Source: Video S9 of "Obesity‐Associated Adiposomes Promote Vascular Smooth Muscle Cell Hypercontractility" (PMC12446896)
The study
The authors isolate adiposomes (extracellular vesicles released by adipose tissue) from lean and obese people and from mice on standard or high-fat diet (DIO, diet-induced obesity), and test their effects on small arteries and vascular smooth muscle cells (SMCs).

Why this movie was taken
It is one of a set comparing calcium signals in cultured SMCs (the methods describe human aortic SMCs) under different conditions. Here cells were pretreated with thapsigargin (TG, 2 µM in the caption, 1 µM in the methods), which blocks the SERCA pump and so depletes ER calcium stores, and were exposed to DIO-mouse adiposomes with 2 mM extracellular calcium. Cells are loaded with Fluo-4 AM (brighter when calcium rises). Left: grayscale fluorescence; right: the same field in pseudocolour (no colour key shown). Confocal, 40x water objective, 2 frames/s; printed clock (read as min:s) 00:01 to 02:29. The figure legend gives 30 s of baseline, then 120 s with adiposomes; addition is not marked in the frames shown. No scale bar.

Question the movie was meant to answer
Does Fluo-4 signal change in TG-pretreated cells during the recording, and if so when, where and how?

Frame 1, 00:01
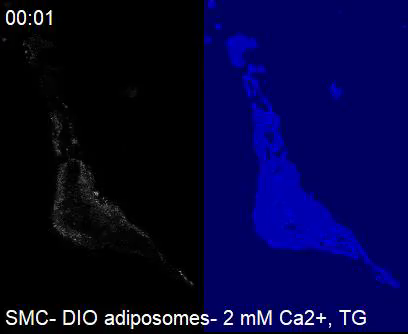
This is a cultured vascular smooth muscle cell, with a broad body that tapers into two thin processes. In smooth muscle, cytosolic calcium drives contraction through calmodulin and myosin light-chain kinase. Calcium enters through plasma-membrane channels or is released from the ER through IP3 and ryanodine receptors. SERCA pumps it back into the ER, while membrane pumps and exchangers expel it. Thapsigargin blocks SERCA, so the ER leaks empty and cannot refill. The experiment therefore asks whether adiposomes from obese mice can still raise calcium when the store is unavailable. With 2 mM calcium outside, any rise would most likely come from entry, whereas a flat trace would suggest that the response needs a loaded store.

At this point, within the stated baseline, the cell appears quiet. Fluo-4 is faint and grainy, somewhat stronger along the body's margins and at the tip of one process, and the pseudocolour stays near the bottom of its range throughout, with no hot spot or wave. The dimmer interior may include the nucleus, but dye distribution or the optical section could explain it equally well. Store depletion would open STIM–Orai channels, yet no large calcium load is evident. Fluo-4 is not ratiometric, so one frame cannot give the resting concentration or confirm that the ER is empty.

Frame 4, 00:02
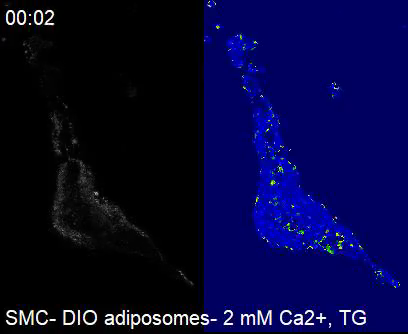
The cell shows no convincing calcium rise over this second, still within the stated baseline. Its raw Fluo-4 signal keeps the same faint margins and process tip and is, if anything, slightly dimmer, perhaps from bleaching. Scattered pseudocolour specks do accumulate, but mainly where dye signal is weakest: the dim interior, the base of the thinner process and the cell edges. They also appear on a detached fragment away from the cell, and no wave links them.

Calcium sparks would need a loaded ER, which thapsigargin should have removed, and they usually fade within tens of milliseconds, whereas many of these specks persist. Local entry through Orai or other channels remains possible, but should brighten the raw signal too. More likely, the pseudocolour is a ratio to the first frame, which exaggerates noise in dim pixels. If so, its uniformity at 00:01 was built in and was not evidence of a quiet cell, as I earlier implied.

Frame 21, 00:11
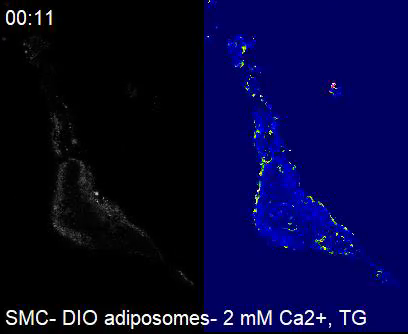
The cell still shows no convincing rise in bulk calcium, about ten seconds into the stated baseline. Its raw Fluo-4 signal stays faint, with the same margins and no wave. What changes is the pattern in the pseudocolour: scattered specks thin out across the body, while persistent narrow lines build gradually along one flank of the body and the opposite upper margin.

Entry through Orai or other plasma-membrane channels could begin at these edges. With SERCA blocked, though, sustained entry should spread inward within seconds and brighten the raw signal, and neither is seen. A very slight shift of the cell or focus is more likely, carrying dye into pixels that were nearly dark in the reference frame. The detached fragment also intensifies along its upper side, and the body's lower edge loses specks, which fits movement. Noise alone, as I proposed earlier, does not explain such ordered rims. Weak local entry remains possible.

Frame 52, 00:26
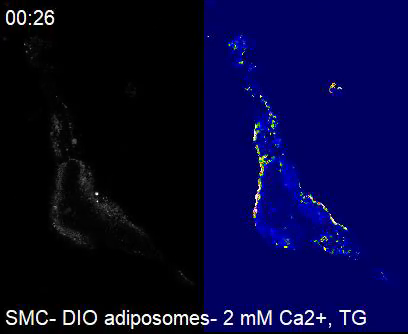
The cell's bulk calcium still does not rise, while the rims seen earlier strengthen steadily. They grow into nearly continuous lines along one flank, up into the base of the thicker process, and along the opposite upper margin. The raw Fluo-4 signal does not brighten at these edges. It has fallen by about a third since the start in the deep interior and at the thinner process's tip, yet by only a few per cent along the margins. Uniform bleaching would not spare the margins, so a focus change fits better; calcium extrusion by plasma-membrane pumps could contribute.

Slow, steady growth over some 15 seconds, with no inward spread, argues against a calcium wave or strong store-operated entry. Gain on two facing margins also makes a purely sideways shift, part of my earlier explanation, less likely. A focus change or slight spreading of the cell edge fits better, with weak submembrane entry still possible. By the legend's timing, adiposomes have not yet been added, so the rims belong to a drifting baseline. Further growth at the same edges would not by itself show a response.

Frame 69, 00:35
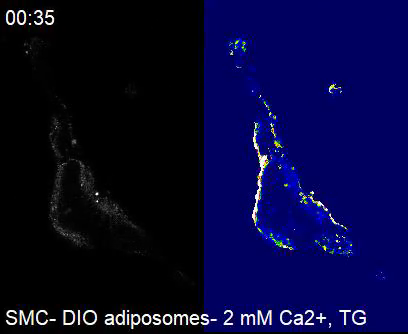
The cell still shows no bulk calcium rise across the legend's 30 s addition time, but its signal pattern shifts abruptly. Between about 00:29 and 00:31 the ratio-like rims thicken along the flank and opposite margin, and a patchier rim strengthens along the body's lower margin. Then they largely hold until 00:35. Over the same step, raw Fluo-4 dims in the thicker process and almost disappears at the thinner process's tip, while the body's interior falls slightly in the pseudocolour.

The timing would suit adiposomes opening plasma-membrane channels, but entry with SERCA blocked should brighten the raw signal and spread inward, not leave the interior dimmer. Adding fluid probably nudged the focus or the cell, moving dye-filled edges into once-dark pixels. Faster extrusion by membrane pumps could lower interior calcium but would not explain the rims. A small, strictly submembrane rise remains possible. The step is faster than the earlier drift, so drift alone no longer suffices.

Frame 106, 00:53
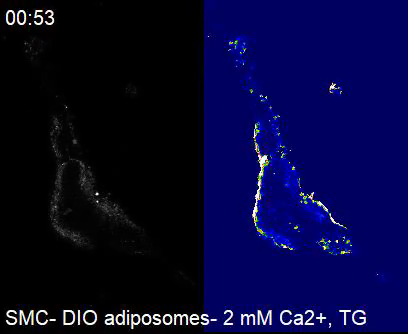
The cell still shows no bulk calcium rise, now about 23 s past the legend's addition time. Its raw Fluo-4 signal is essentially unchanged, the body's interior stays low, and no wave or transient crosses it. The flank and upper-margin rims hold without widening inward, while the lower-margin rim becomes thinner and patchier by about 00:44. A step that then persists at some edges and partly relaxes at another fits a small lasting shift in focus or cell position better than calcium entry. Steady entry balanced by membrane pumps could also plateau, but only if confined beneath the membrane.

In other smooth muscle cells, agonists that release stored calcium usually act within seconds, so this silence fits a response that needs a loaded ER. It is not proof: addition is unmarked, adiposomes may act slowly, and this recording has not yet shown that the cell can respond. Thapsigargin may also have opened Orai channels before recording began, and a ratio to the first frame would hide such steady entry.

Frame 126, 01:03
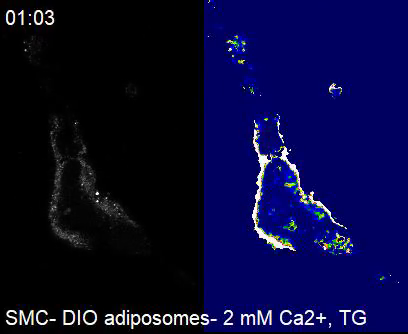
The cell now begins a calcium rise, about 30 s after the legend's addition time, following what looks like a focus change. From about 00:55 a new rim forms along the previously weak margin of the thicker process and its base. A round punctum in that process disappears and its distal stretch and the thinner process's tip fade, so a different optical section is probably in view. Raw Fluo-4 stays level until about 01:00, then climbs at both margins to roughly 1.4 times its earlier level by 01:03, and somewhat more along the lower margin. Patches appear inside the body.

Cytoplasmic gain on both sides of the body would fit entry through Orai or other plasma-membrane channels, since the thapsigargin-treated ER should have little to release. Adiposomes might promote such entry, but the focus change is recent and the detached fragment is brightening too, so both may contribute. My earlier reading of silence as fitting a need for a loaded ER is therefore weaker.

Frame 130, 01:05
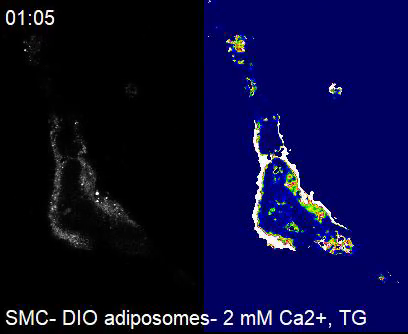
The cell's calcium rise is now steep and involves the whole cell. Over about two seconds raw Fluo-4 climbs by about a third, to nearly twice its level at 00:53, at the flank, upper and lower margins, both processes and the thicker process's far end. The dim interior, probably including the nucleus, brightens too. It still looks low in the pseudocolour because it had been brighter at the start of recording, which is probably that display's reference. There is no travelling front.

Near-simultaneous gain at distant sites fits entry through plasma-membrane channels such as Orai better than a release wave, and thapsigargin should have removed ER release. Incompletely emptied stores remain possible. The detached fragment brightens in step with the cell: if it is living, dye-loaded cell material it could share the rise, but otherwise a focus or detection change would have to contribute. Adiposomes may be driving the rise, but the timing alone cannot show that.

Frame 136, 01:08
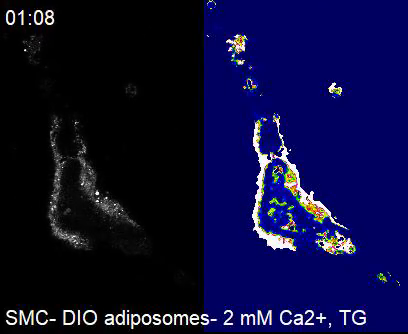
The cell's calcium rise continues but begins to slow, rather than starting a new wave. Over about three seconds raw Fluo-4 gains another quarter, reaching about 2.5 times its level at 00:53, with margins, processes and interior climbing together. In the pseudocolour the margins are saturated, so their gain is hidden there, while interior spots enlarge and begin to link.

A slowing, distributed climb fits entry outpacing membrane extrusion by a shrinking amount, with SERCA unable to help clear calcium. Cytoplasmic buffers and mitochondria could also slow the climb. The interior spots grow in place, so they probably mark cytoplasm over the nucleus, nuclear structures or dye-loaded organelles crossing the display's threshold, not a spreading signal. The detached fragment again rises by about a quarter, in proportion to the cell. That shared course fits living material with the same response, but it equally leaves a common focus or detection change open. The thicker process's core stays dark, perhaps because dye is sparse there.

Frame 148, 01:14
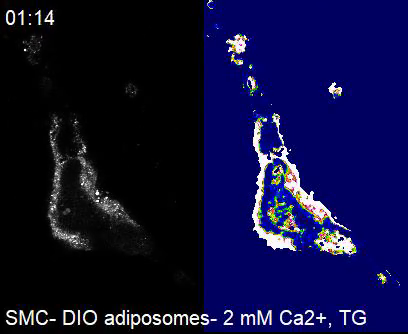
The cell's calcium rise pauses and then restarts. Raw Fluo-4 reaches a shoulder near 2.6 times its level at 00:53 and stays almost flat from about 01:09 to 01:12. From 01:12 to 01:13 it turns upward again, and by 01:14 it is about 3.2 times that level. Margins, processes, far end and interior all take part, with no travelling front; in the pseudocolour the cytoplasm beneath the upper margin nears the top of the scale and the interior spots merge into a loose network.

A shoulder followed by a second, simultaneous climb suggests that entry and extrusion briefly balanced before entry increased again, perhaps as more Orai channels opened or another pathway joined. Calcium release from an incompletely emptied store could also add to it. The detached fragment and the small objects along the processes pause and resume with the cell. They may be living cell material sharing the rise, but such close agreement also fits a change in focus or detection. The thicker process's core stays low.

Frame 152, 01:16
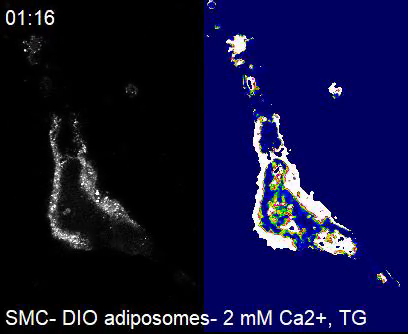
The cell's calcium rise steepens, so the step at 01:14 was the start of a ramp. Over about two seconds raw Fluo-4 gains another quarter and reaches about four times its level at 00:53, in the margins, both processes, the far end and the dim interior alike. In the pseudocolour the cytoplasm beneath the upper margin becomes almost uniformly saturated and the interior spots thicken into a denser network.

Gain at separate sites without a travelling front still fits plasma-membrane entry outpacing extrusion, with SERCA blocked. The second climb is faster than the first, so entry is probably still increasing, not merely being cleared more slowly. The interior network may be calcium reaching the perinuclear cytoplasm, or the nucleus through its pores. The low band between that network and the flank rim does not show that calcium stays low there, because its raw signal was higher at the start of recording and a ratio to that moment understates the present gain. The detached fragment brightens as well, so a focus or detection contribution remains possible.

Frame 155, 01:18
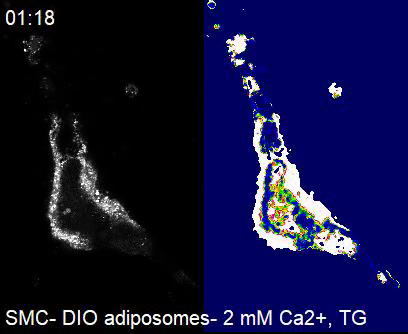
The cell's calcium rise continues at close to its fastest rate, in the margins as well as the interior. In about a second and a half raw Fluo-4 gains nearly another fifth, to about 4.7 times its level at 00:53. The dim interior rises by a similar or larger fraction, although it remains much darker than the surrounding cytoplasm. The pseudocolour seems to show a mainly interior climb only because the margins are already at the top of its scale; new patches there link the perinuclear network toward the upper margin.

Continued entry with SERCA blocked would raise calcium through the cytoplasm and, by diffusion through nuclear pores, probably in the nucleus too. The interior trails the margins by only a second or two, as expected for diffusion across a thin cell, although stray light from the bright margins could add to it. Both processes' distal stretches gain faintly. The detached fragment brightens by about a fifth, in step with the cell, so a shared focus or detection change is still not excluded.

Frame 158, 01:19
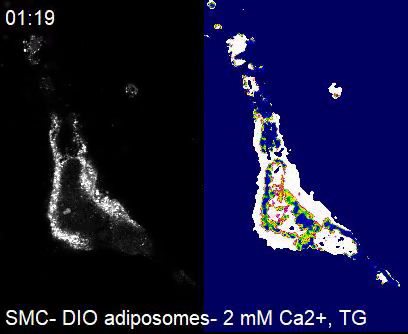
The cell's calcium rise keeps climbing steeply, by about 16% in a second and a half, and raw Fluo-4 is now about 5.5 times its level at 00:53. The gain is cell-wide. In the pseudocolour it shows mainly where the scale is not yet saturated: the perinuclear network joins more solidly, the low band beside the flank rim narrows, the gap beside the thinner process's base fills in and intermediate values creep into the edges of the thicker process's core.

The late filling of these regions mostly reflects when each crosses the display's range, since their raw signal follows nearly the same course as the margins. Calcium building up throughout the cytoplasm, as entry exceeds extrusion with SERCA blocked, fits this. A small, bright double body inside the dim interior also brightens strongly; it may be nucleoli, which would place calcium-sensing dye in the nucleus, but no nuclear stain confirms this. The detached fragment rises with the cell, so a focus or detection contribution remains possible.

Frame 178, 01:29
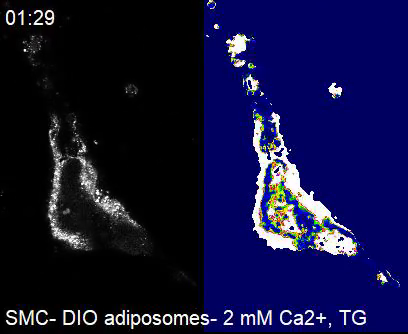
The cell's calcium signal peaks, holds briefly and then falls. Raw Fluo-4 tops out at about six times its level at 00:53 by 01:21, with regions differing between roughly four- and sevenfold, and sags only slightly until about 01:26. From 01:27 the fall accelerates, and by 01:29 about a fifth of the peak signal has gone from the margins and the thinner process's base, with similar or larger losses in the interior. In the pseudocolour the perinuclear network breaks up, while the saturated rims hide the parallel loss.

The five-second top could be entry nearly matched by extrusion; few areas saturate in raw Fluo-4, so it is not just a display ceiling. Plasma-membrane pumps and sodium–calcium exchange could now be outpacing entry, perhaps as Orai channels inactivate, since blocked SERCA can contribute little. However, the fall starts everywhere within about a second, and the detached fragment loses about a quarter too, so a focus or detection change may contribute. Whether the lower level persists will help separate these.

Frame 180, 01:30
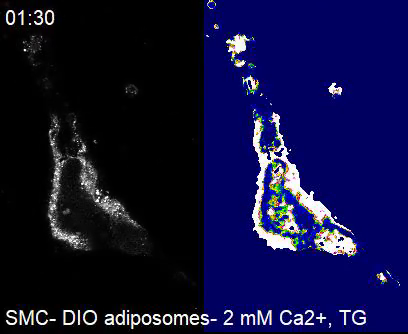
The cell's calcium signal is falling fast, so the drop at 01:29 was the start of a sustained decline rather than a one-frame dip. In one second raw Fluo-4 loses about 14%, to roughly four times its level at 00:53, in the margins, thinner process's base, far end and interior alike. In the pseudocolour the perinuclear network shrinks to scattered islands, and specks just below the top of the scale appear beneath the upper margin.

A fall at many sites without a travelling front fits plasma-membrane pumps and sodium–calcium exchange outpacing a weakened entry, since SERCA is blocked. It is now faster than the steepest part of the rise, which would need entry to shut down sharply while extrusion ran hard. The detached fragment and the small objects along the thicker process lose signal in about the same proportion. A focus or detection change therefore probably contributes, unless they are living material following the same calcium change. The body's edges do not draw inward, so contraction is not evident.

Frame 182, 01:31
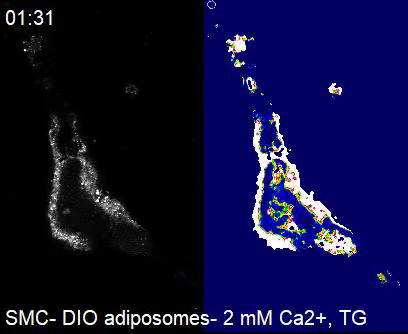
The cell's calcium decline continues at nearly the same pace. Raw Fluo-4 loses another 14% or so in a second, to about 3.5 times its level at 00:53, and has passed the halfway point between peak and pre-rise signal. In the pseudocolour the cytoplasm beneath the upper margin and the base of the thinner process develop more sub-saturated patches, and the perinuclear islands shrink and separate.

The interior and flank band emptied first in that display and the upper margin is following, as expected if one cell-wide fall takes the weakest regions below its range first. The order therefore need not mean that calcium is cleared from the centre outward; raw signal falls almost together, with the interior ahead by about a second at most. Plasma-membrane pumps and sodium–calcium exchange could drive it as entry weakens, but losing half of a 20-second rise in about four seconds is quick with SERCA blocked. The detached fragment and the objects along both processes fade too, so a focus or detection change probably contributes.

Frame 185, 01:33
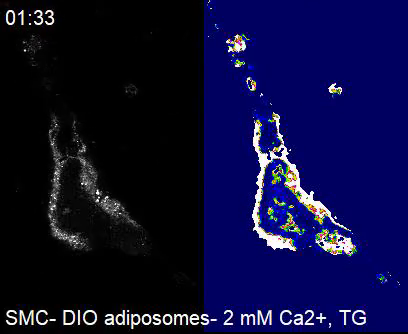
The cell's calcium decline continues but starts to brake. Raw Fluo-4 drops about another fifth in a second and a half, to about 2.8 times its level at 00:53, and the rate of loss roughly halves toward the end. The fall is again cell-wide; in the pseudocolour the perinuclear islands shrink to small remnants and sub-saturated patches widen beneath the upper margin.

A loss that slows as the signal drops suits plasma-membrane pumps and sodium–calcium exchange exceeding reduced entry, and a course of about six seconds fits a single sudden focus jump less well. It is far too fast and too well defined for bleaching. A focus shift or detection change over several seconds could look similar, and the detached fragment and objects along the processes fade in proportion. The outermost rims stay saturated, but that hides a real fall in the margins. The body's margins now lie slightly further out than before the rise and have not moved back, so the cell's outline in this section did not simply follow calcium up and down.

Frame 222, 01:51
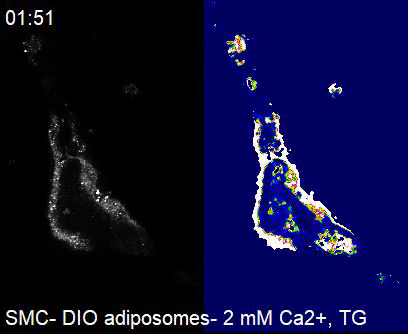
The cell's calcium decline stops abruptly at about 01:34 and gives way to a plateau. Raw Fluo-4 then loses only a few per cent over 17 seconds and stays at about 2.6 times its level at 00:53, so the fall that began at 01:27 was partial. The pseudocolour changes little too, apart from slight thinning of the perinuclear islands and a few sub-saturated patches in the lower margin.

A quick fall that flattens fits membrane extrusion slowing as calcium drops, until it nearly balances residual entry; with SERCA blocked, little could return to the ER. The persistence asked about at 01:29 rules out a brief dip but not a lasting focus shift or detection change, and bleaching could account for the slight sag. The plateau lies close to the shoulder seen around 01:10, perhaps because the first component of the rise persisted while the second switched off. The remaining islands keep their places for many seconds, so they are not sparks; they probably mark fixed organelles or spots that began very dim.

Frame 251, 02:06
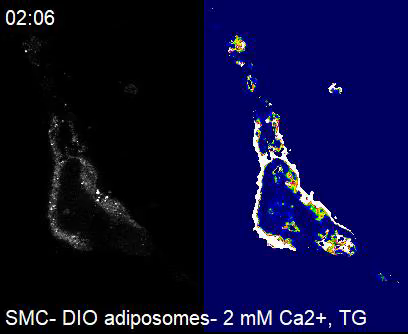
The cell's signal holds its plateau until about 01:59, then takes a second, smaller step down. Raw Fluo-4 loses about 14% between 01:59 and 02:03, to about 2.1 times its level at 00:53, then steadies again by 02:06. Margins, thinner process's base and interior take part, with only a small change in the thicker process. Several perinuclear islands fade in the pseudocolour.

A further drop in entry against steady membrane extrusion, with SERCA blocked, would produce this. However, the detached fragment falls by about a fifth at the same time, so a focus or detection change is at least as likely. A step within four seconds between two level stretches is not what continuous bleaching would give. No new rise or wave appears. The outermost rims stay saturated, so they say little about calcium now.

A bright particle beside the cell around 01:57 to 02:03 evokes no local brightening. It coincides with the step but is unidentified and cannot be called an adiposome. Its absence from the pseudocolour suggests that display is masked or averaged outside the cell.

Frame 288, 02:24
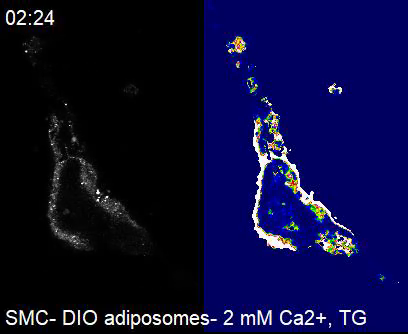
The cell's calcium signal is now level, at about twice its level at 00:53, with no new rise, wave or transient over 18 seconds. Raw Fluo-4 changes by only about 1%, and the perinuclear islands mostly flicker in place. Only the thicker process near the body changes in the pseudocolour, losing some saturation along its edges while its far end holds.

Residual entry nearly balanced by plasma-membrane pumps and sodium–calcium exchange would give such a level, with SERCA blocked. A lasting focus or detection offset would look as steady, so stability does not separate them. So flat a trace leaves little room for bleaching at this stage.

A round spot reappears in raw Fluo-4 within the thicker process by about 02:17, where a similar one sat until it faded around 00:55–01:00. It persists without spreading, so it is probably the same dye-rich organelle or particle coming back into focus, not a spark. That suggests the optical section through this process was shifted during the rise and has partly returned, even though the cell's signal stays raised.

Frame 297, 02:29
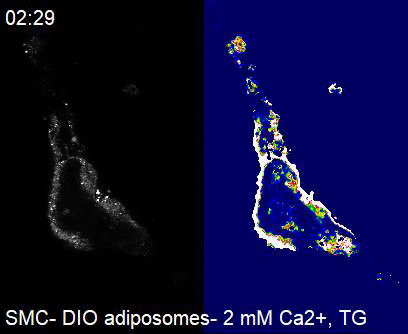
The cell ends the recording at its lower level, with no new calcium wave or transient over the last five seconds. Raw Fluo-4 is constant at about twice its level at 00:53, and the perinuclear islands flicker in place. The base of the thinner process and parts of the thicker process regain a little pseudocolour, too slight and patchy to call a second rise. A steady level fits residual entry roughly balanced by membrane extrusion, or a stable focus or detection offset.

Over the whole movie, raw Fluo-4 rose about sixfold between about 01:00 and 01:21, in two phases with a shoulder near 01:10, fell partly from 01:27 to 01:34, and stepped down once more around 02:01. Its distributed pattern, without a travelling front, suits plasma-membrane entry better than ER release. However, the rims predate the stated addition, a focus change just preceded the rise, the detached fragment followed the same course, and one cell without a vehicle control cannot tie the rise to adiposomes.

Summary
In smooth muscle, calcium enters through plasma-membrane channels or leaves the ER. SERCA refills the ER, while membrane pumps and exchangers expel calcium. Thapsigargin blocks SERCA, so a rise should depend mainly on entry, although store depletion is not verified here. From 00:01 to 00:59 the cell showed no bulk rise. Ratio-like rims grew during the stated baseline and stepped up near 00:30, probably from a small movement or focus change; the DIO movie without thapsigargin (Video S8) shows a similar disturbance at 00:26–00:29. Another apparent focus change came at 00:55–01:00. Raw Fluo-4 then rose from about 01:00, reached a shoulder near 2.6-fold at 01:09–01:12, and climbed again to about sixfold by 01:21. It held until 01:26, fell to about 2.6-fold by 01:34, stepped to about twofold at 01:59–02:03 and stayed there. No travelling wave appeared. Entry outpacing and then nearly balancing extrusion fits, but channels and pumps were not observed directly.

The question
Answered for the signal, not for its cause. Fluo-4 does change despite thapsigargin: a large, cell-wide, two-phase rise begins about 30 s after the legend's addition time and partly reverses. Every region rises nearly together, between about four- and sevenfold, with the dim interior trailing the margins by only a second or two. The apparent inward spread in the pseudocolour comes mostly from saturation and from scaling to the start of recording. In the paper's other movies, one cell each and without thapsigargin, DIO adiposomes with calcium gave a rise starting at about the same clock time (01:01, near 2.7-fold). DIO adiposomes without external calcium gave only fading; lean-human adiposomes gave no rise, and SD-mouse adiposomes a slow gain of about a fifth. This favours calcium entry linked to obese adiposomes. Against certainty, the detached fragment follows the same time course, so focus or detection may contribute, addition is unmarked, and there is no thapsigargin-treated vehicle or calcium-free control among the listed cultured-cell movies.

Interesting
The signal loses about two thirds of its gain in some seven seconds while SERCA should be blocked, whereas the DIO cell without thapsigargin needs about a minute to lose roughly half. In thapsigargin-treated HEK cells, membrane pumps bring bulk calcium down over many minutes despite continuing entry (PMC11234650). Sudden closure of entry, or a focus or detection change, could explain the speed. Confidence is high that the signal falls, low in the mechanism. A ratiometric dye, a reference dye and calcium removal would test this.

The dim, sharply bounded interior, perhaps the nucleus, does brighten, about five- to sixfold from its level just before the rise, but only two- to threefold from the first frame, because it had dimmed during the first minute. Confidence is high for the brightening, moderate that it reports nuclear calcium, since stray light could add. A nuclear stain, z-stacks and a nucleus-targeted sensor would test this.

The cell gives no sign of contraction: its margins move slightly outward and stay there. A punctum in the thicker process vanishes just before the rise and a similar one returns near the end. Spreading, swelling or a shift of the optical section could explain both. Confidence is moderate. Small drifting particles are most numerous around 01:20–01:30; they are unidentified, and labelled adiposomes would show whether any are vesicles.

